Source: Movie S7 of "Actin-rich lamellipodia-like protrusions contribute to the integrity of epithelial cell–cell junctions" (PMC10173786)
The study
The authors use electron microscopy, live imaging, proximity proteomics, an Arp2/3 inhibitor and a gene knockout in MDCK (canine kidney epithelial) cells to ask how the I-BAR protein MTSS1, which binds phosphoinositide-rich membranes and senses or generates negative membrane curvature, relates to actin and the plasma membrane at cell-cell junctions.

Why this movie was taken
To follow MTSS1 and actin together in living cells. The cells co-express EGFP-tagged full-length MTSS1 (green) and mCherry-tagged LifeAct, which labels F-actin (magenta); overlap looks white. No drug treatment or knockout is mentioned. The caption describes a confluent monolayer; cells without the markers would appear dark. Single merged panel, confocal microscopy, 37 °C. The printed clock runs from 00:00 to 04:40, apparently min:s, with roughly 9 s between distinct images (estimated). Many frames are repeats. No scale bar is visible.

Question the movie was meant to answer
Where are MTSS1 and F-actin relative to each other at the cell edges and contacts, and how, if at all, do these regions change over time?

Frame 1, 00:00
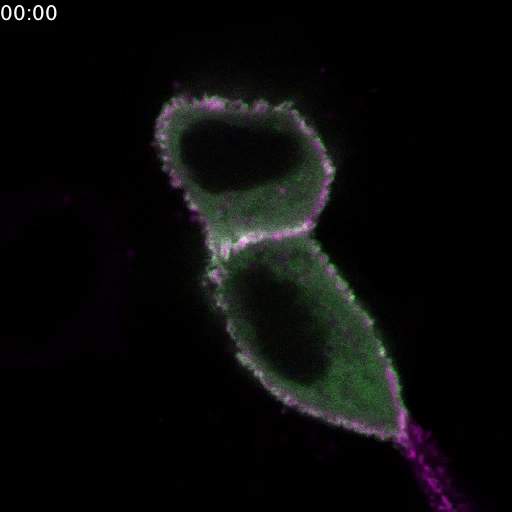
These two neighbouring MDCK cells sit in a confluent sheet, among neighbours that are dark or carry only faint LifeAct. In such sheets, cadherin adhesions couple each cell's actin cortex to the next. Arp2/3-branched actin pushes small protrusions against the adjoining membrane, while myosin pulls back. MTSS1 could link membrane to actin here: its I-BAR domain binds membrane lipids and promotes outward protrusions, and its WH2 domain binds actin monomers (PMC11615175). The movie asks whether MTSS1 and F-actin share the same edge sites, and whether those sites persist or turn over.

At the start, both cells hold MTSS1 along nearly their whole perimeter, together with F-actin, above a diffuse cytosolic pool that is excluded from the nuclei. The borders with unlabelled cells are scalloped into small actin-rich bumps. MTSS1 rims some bumps on the outside, as expected of a membrane protein, but this looks clearest on edges facing one way, so a small shift between the two channels probably adds to it. The shared contact is the strongest band; away from its ends both markers are about one and a half to two times as bright as on a single edge, close to what two labelled cortices would give together. A process at the lower cell's tip shows LifeAct with little MTSS1, probably from a neighbour expressing mainly LifeAct. One frame cannot show whether the bumps are dynamic.

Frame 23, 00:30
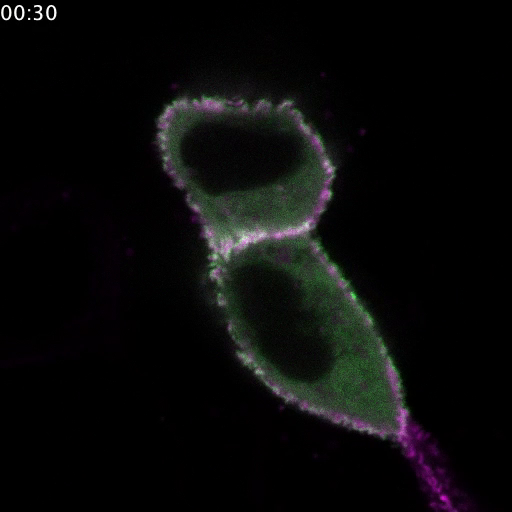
The two cells keep their outlines and shared contact while their edges remodel locally, so the junctional cortex holds its overall form even as its small protrusions change over tens of seconds. Many bumps can still be recognised after 30 s, but along the upper cell's far edge the scallops have altered in shape and spacing, and a narrow gap has opened within the actin- and MTSS1-bearing rim. On the flank that leads from there to the contact, one stretch gains LifeAct by roughly 30% and MTSS1 by about 20%. This timescale would fit local actin assembly and disassembly against the membrane, although bumps tilting through the optical section could look similar.

On the lower cell's long outer flank, a compact MTSS1-rich spot that was already there at 00:00 becomes only about a tenth brighter, while LifeAct beside it stays low and flat. MTSS1 and F-actin therefore share the edge without matching point for point; whether this spot precedes actin assembly or remains after actin loss cannot yet be told. The contact remains continuously enriched in both. The lower nucleus's smoother outline may reflect a slight focal shift, so I would not read the cytoplasmic changes as recruitment.

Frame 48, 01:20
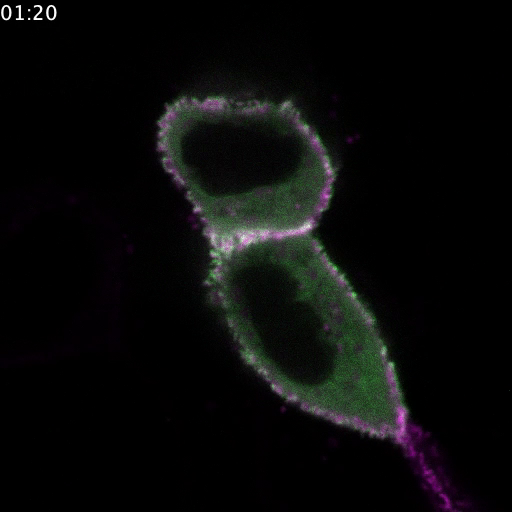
The junctional cortex keeps its overall layout while the balance of actin and MTSS1 shifts at individual sites. On the lower cell's opposite shoulder, just below the contact, LifeAct in the fringe falls by about a fifth while MTSS1 holds, so a cluster that began with an actin-rich core becomes a row of mainly MTSS1-outlined fingers. Actin is probably being lost from under membrane that MTSS1 still coats. In melanoma cells carrying another I-BAR domain, withdrawal of actin likewise left actin-poor membrane fingers behind (PMC2682576). The projections therefore need not be growing by fresh actin assembly, and a focal shift could contribute.

On the long outer flank, the MTSS1-rich spot dims by only about 15% and stays in place, with no rise in LifeAct beside it. So a single MTSS1 focus can last more than a minute without seeding a visible actin structure, while smaller foci nearby come and go.

Along the upper cell's far edge, the gap in the rim gives way to a speckled stretch with weaker LifeAct. The contact stays enriched in both markers, and its broad end looks more finger-like, perhaps interdigitated or tilted membranes. The lower nucleus's indented outline may again reflect focal drift.

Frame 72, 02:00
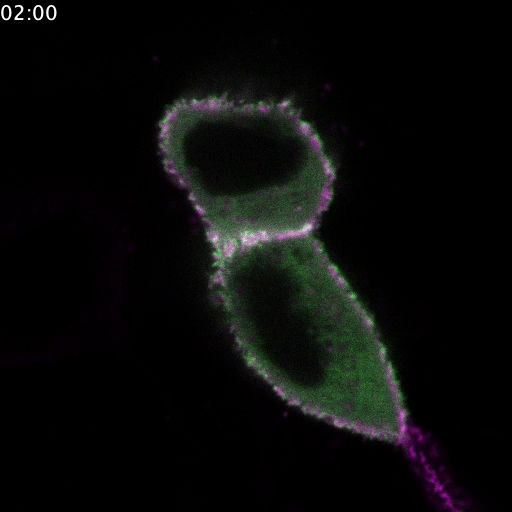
The cells keep renewing the small actin and membrane structures along their edges without moving the edges themselves. In the lower cell, the cluster just below the contact regains LifeAct at its base, by roughly 15% with a peak near 01:50, while its MTSS1 dims by a similar amount; the fingers nearest the contact change little. Actin thus returns to a membrane site it had partly left, and MTSS1 does not build up with it, although projections shifting through the optical section could mimic this. The lower nucleus's cross-section shrinks by about a seventh over the same interval, so focus in that cell may be moving. On the long outer flank the lasting MTSS1 spot is still present, and MTSS1 lies outside LifeAct there; the opposite flank shows almost no such offset, so part of this layering probably comes from a shift between channels.

The contact stays enriched in both markers, but its broad end now divides into more distinct patches, while the narrower stretch remains LifeAct-rich. The contact therefore persists while its parts rearrange, perhaps as interdigitated membranes shift. Along the upper cell's far edge, LifeAct foci brighten by 01:50–02:00 and fill in much of the weak stretch, so cover there partly recovers, but the rim stays uneven.

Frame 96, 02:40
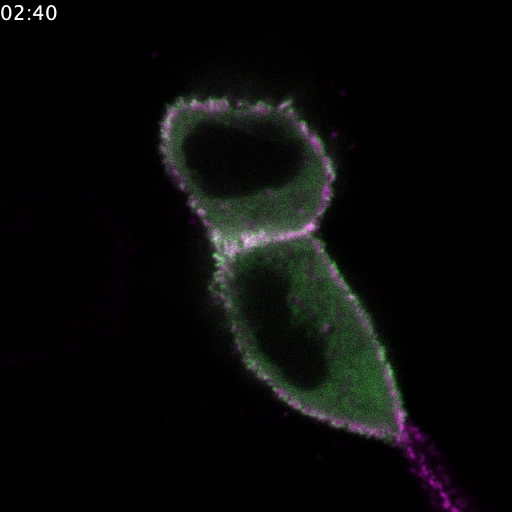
Actin leaves one cluster of protrusions ahead of MTSS1, while the contact stays put. In the lower cell's cluster just below the contact, LifeAct weakens by about 15% between 02:00 and 02:40 while MTSS1 hardly changes, and the fingers nearest the contact are now mainly MTSS1-outlined. The earlier gain of actin was therefore not a one-way step. MTSS1 probably remains on curved membrane while the actin inside is disassembled or renewed, although focal shift could also uncover different parts of the fingers.

Farther along the same flank, a thin projection carrying both markers stands out for about 20 s and is largely gone by 02:40, which shows how briefly individual projections can last. On the long outer flank, the MTSS1 spot seen since the start has faded to the level of its surroundings by about 02:20, after some two minutes, and some LifeAct gathers nearby at 02:40. Beside the lower nucleus, a LifeAct-rich spot with no matching MTSS1 persists for about 30 s and moves little. It may be actin on an internal vesicle, and it suggests that MTSS1 does not follow F-actin everywhere. The contact remains enriched in both, and the upper cell's far rim has opened again, with weak LifeAct along more than a quarter of it.

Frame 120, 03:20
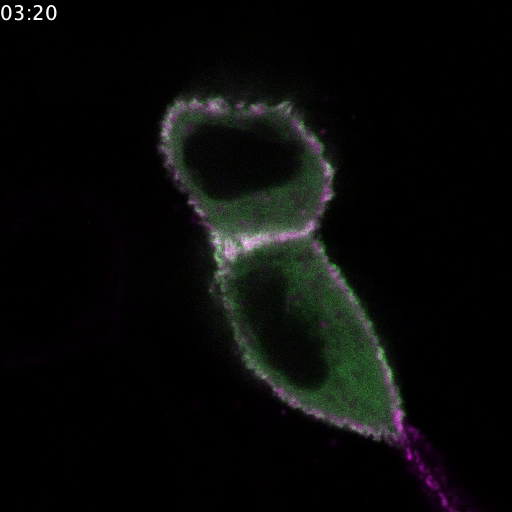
The cells keep reorganising actin under a lasting MTSS1-bearing edge. On the lower cell's long outer flank, a short way below the contact, LifeAct rises from about 02:50, peaks near 03:10 roughly 40% above its 02:30 level, and stays thickened through 03:20. MTSS1 shows no lasting build-up there, before or during the gain. This local actin gain outlasts many single projections and probably reflects continued assembly or bundling beneath the membrane. It brings the stretch back to about its level at 00:00.

On the opposite shoulder, the outermost MTSS1-outlined fingers become fainter and the fringe lies closer to the cell body, so MTSS1 does not hold them out indefinitely; they may be retracting or leaving the optical section. Next to them, the contact's broad end stays patchy, and one patch gains about 12% in LifeAct with little change in MTSS1. That fits local actin assembly or shifting interdigitations inside a stable junction.

The LifeAct spot by the lower nucleus dims, then a spot reappears close by, so the structure may be longer-lived than I suggested. The upper cell's far rim remains broken.

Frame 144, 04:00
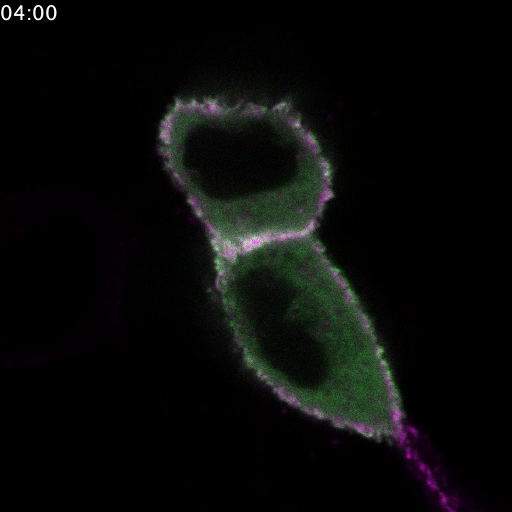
The cells continue to rework their cortical actin and small membrane folds while the contact and overall outlines hold. Along the upper cell's far edge, the LifeAct foci become less compact from about 03:50, and by 04:00 part of the broken stretch carries thin, arched outlines with both markers. This probably reflects small membrane folds with little actin core, so the edge is being reshaped without rebuilding a continuous rim. On the same cell's flank above the contact, a LifeAct-rich bump becomes pointed over the last 20–30 s and is brightest at about 03:50, consistent with local assembly or bundling.

At the contact's broad end, the patch that had brightened loses its extra LifeAct and its separation from the adjacent band blurs, while that band stays LifeAct-rich. Its enrichment was therefore temporary, as expected if interdigitated membranes shift within a stable junction. Below it, a thin LifeAct-rich arc appears on the lower cell's shoulder by 03:50, and here actin lies on the outer side with MTSS1 inside it. The arc may be a neighbour's edge or a fold seen obliquely, and it shows that MTSS1 is not always outermost. The opposite flank's thickened actin stretch narrows, so that gain was also reversible. The nucleus's indentation returns, so a focal contribution remains possible.

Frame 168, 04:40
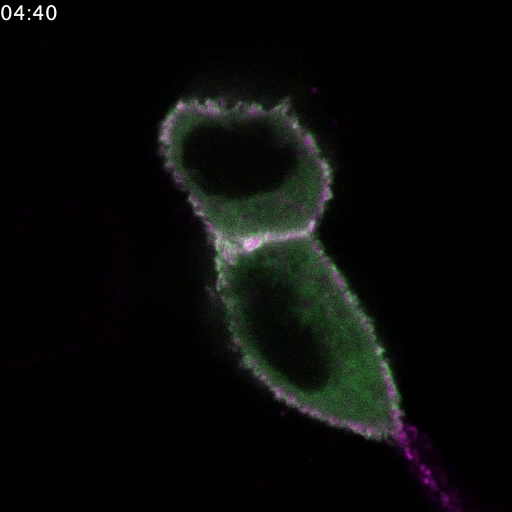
The contact rearranges its actin while keeping its overall span. At its broad end, the LifeAct-rich band looks like a compact patch by about 04:20 and stays so through 04:40, with MTSS1 within and around it. The patch itself hardly brightens and was already the strongest site at 00:00; it stands out mainly because LifeAct in the neighbouring patch and in the narrow stretch falls by roughly a tenth. Actin is therefore probably being lost or shifted around a lasting core, and a bleaching contribution is possible.

The edges against dark neighbours keep turning over. At one corner of the upper cell's far edge, a projection present since the start lengthens slightly and thins into a spike carrying both markers, while its LifeAct falls by almost a fifth, so stretching or tilting is as likely as new actin growth. The LifeAct-rich bump on that cell's flank weakens, and the arc on the lower cell's shoulder, clear until about 04:20, is now faint. The lower nucleus's indentation softens again, so focal drift may contribute.

Across the movie, MTSS1 and F-actin share a persistent edge zone, and their local brightness rises and falls largely together with no delay resolvable at 10 s per image; a local pattern loses half its correlation in about 30 s. Where they part, some fingers keep MTSS1 after LifeAct has weakened. This co-localisation does not show which recruits the other.

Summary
In these MDCK cells, cortical actin supports small membrane protrusions at the borders with dark neighbours. MTSS1, which binds phosphoinositide-rich, curved membrane, occupies the same edge zone. Both markers line nearly the whole perimeter at 00:00 and are strongest at the shared contact, where they reach about one and a half to two times single-edge brightness, close to the sum of two labelled cortices.

The outlines and contact largely hold for 04:40 while local structures change. The lower cell's fringe below the contact loses LifeAct by 01:20 while MTSS1 holds, regains some by 02:00, loses it again by 02:40, and lies closer to the cell body by 03:20. On its long flank a compact MTSS1 spot lasts about two minutes without an actin burst, and a nearby stretch gains about 40% LifeAct between 02:30 and 03:10, then returns. The upper cell's far rim is uneven from the start, and its weak stretches widen and refill.

Actin assembly, disassembly and myosin pulling could together produce this turnover, but the movie does not show these forces directly. In the study's companion movies, LifeAct along cell edges is clearly less patchy under the Arp2/3 inhibitor CK-666 than in the solvent control, so such bumps probably depend on branched actin.

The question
MTSS1 and F-actin share the cell edges and the contact throughout, without matching point for point. Their local brightness along the edges fluctuates largely together, with no delay resolvable at 10 s per image, and a local pattern loses half its correlation in about 30 s. Exceptions are local: some fingers keep MTSS1 when LifeAct weakens (01:20, 02:40). MTSS1 extends slightly farther out than LifeAct on average, but most of the visible layering depends on which way an edge faces, as a small shift between channels would produce.

The movie answers the question partly. Shared location and joint turnover are clear, but a lead shorter than 10 s would be missed, and shared movement through one optical section can also make both markers change together. The merged signal cannot assign the contact's markers to either cell, and no perturbation here tests whether MTSS1 or actin depends on the other. Work with another I-BAR domain in melanoma cells also found mostly coordinated dynamics, with actin withdrawal leaving actin-poor fingers (PMC2682576).

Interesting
1. The contact's two ends behave differently: the broad end divides, brightens and dims in patches and keeps one LifeAct-rich core throughout, while the narrow end stays a thin band that slowly loses LifeAct. Interdigitated membranes may be shifting beside a straighter, perhaps tenser, junction. I am moderately sure of the difference but unsure of its cause. Z-stacks with differently labelled neighbours, plus laser ablation to compare tension, would test this.

2. The upper cell's far rim has one gap near its corner from 00:00 and another from about 01:20 that partly fills near the end, so it is a fluctuating weak stretch rather than a single lasting break. The cortex may be locally thin, or the membrane folded away from the section. I am fairly sure of the pattern, and unsure which explanation holds. A membrane dye, an independent actin marker and fast volume imaging would separate them.

3. LifeAct spots with no matching MTSS1 recur beside the lower nucleus between about 01:10 and 03:20. They may be actin on an endosome, which would suggest MTSS1 does not follow all F-actin. My confidence is low, because the spots may not be one structure. Endosome markers and tracking in volume would test it.

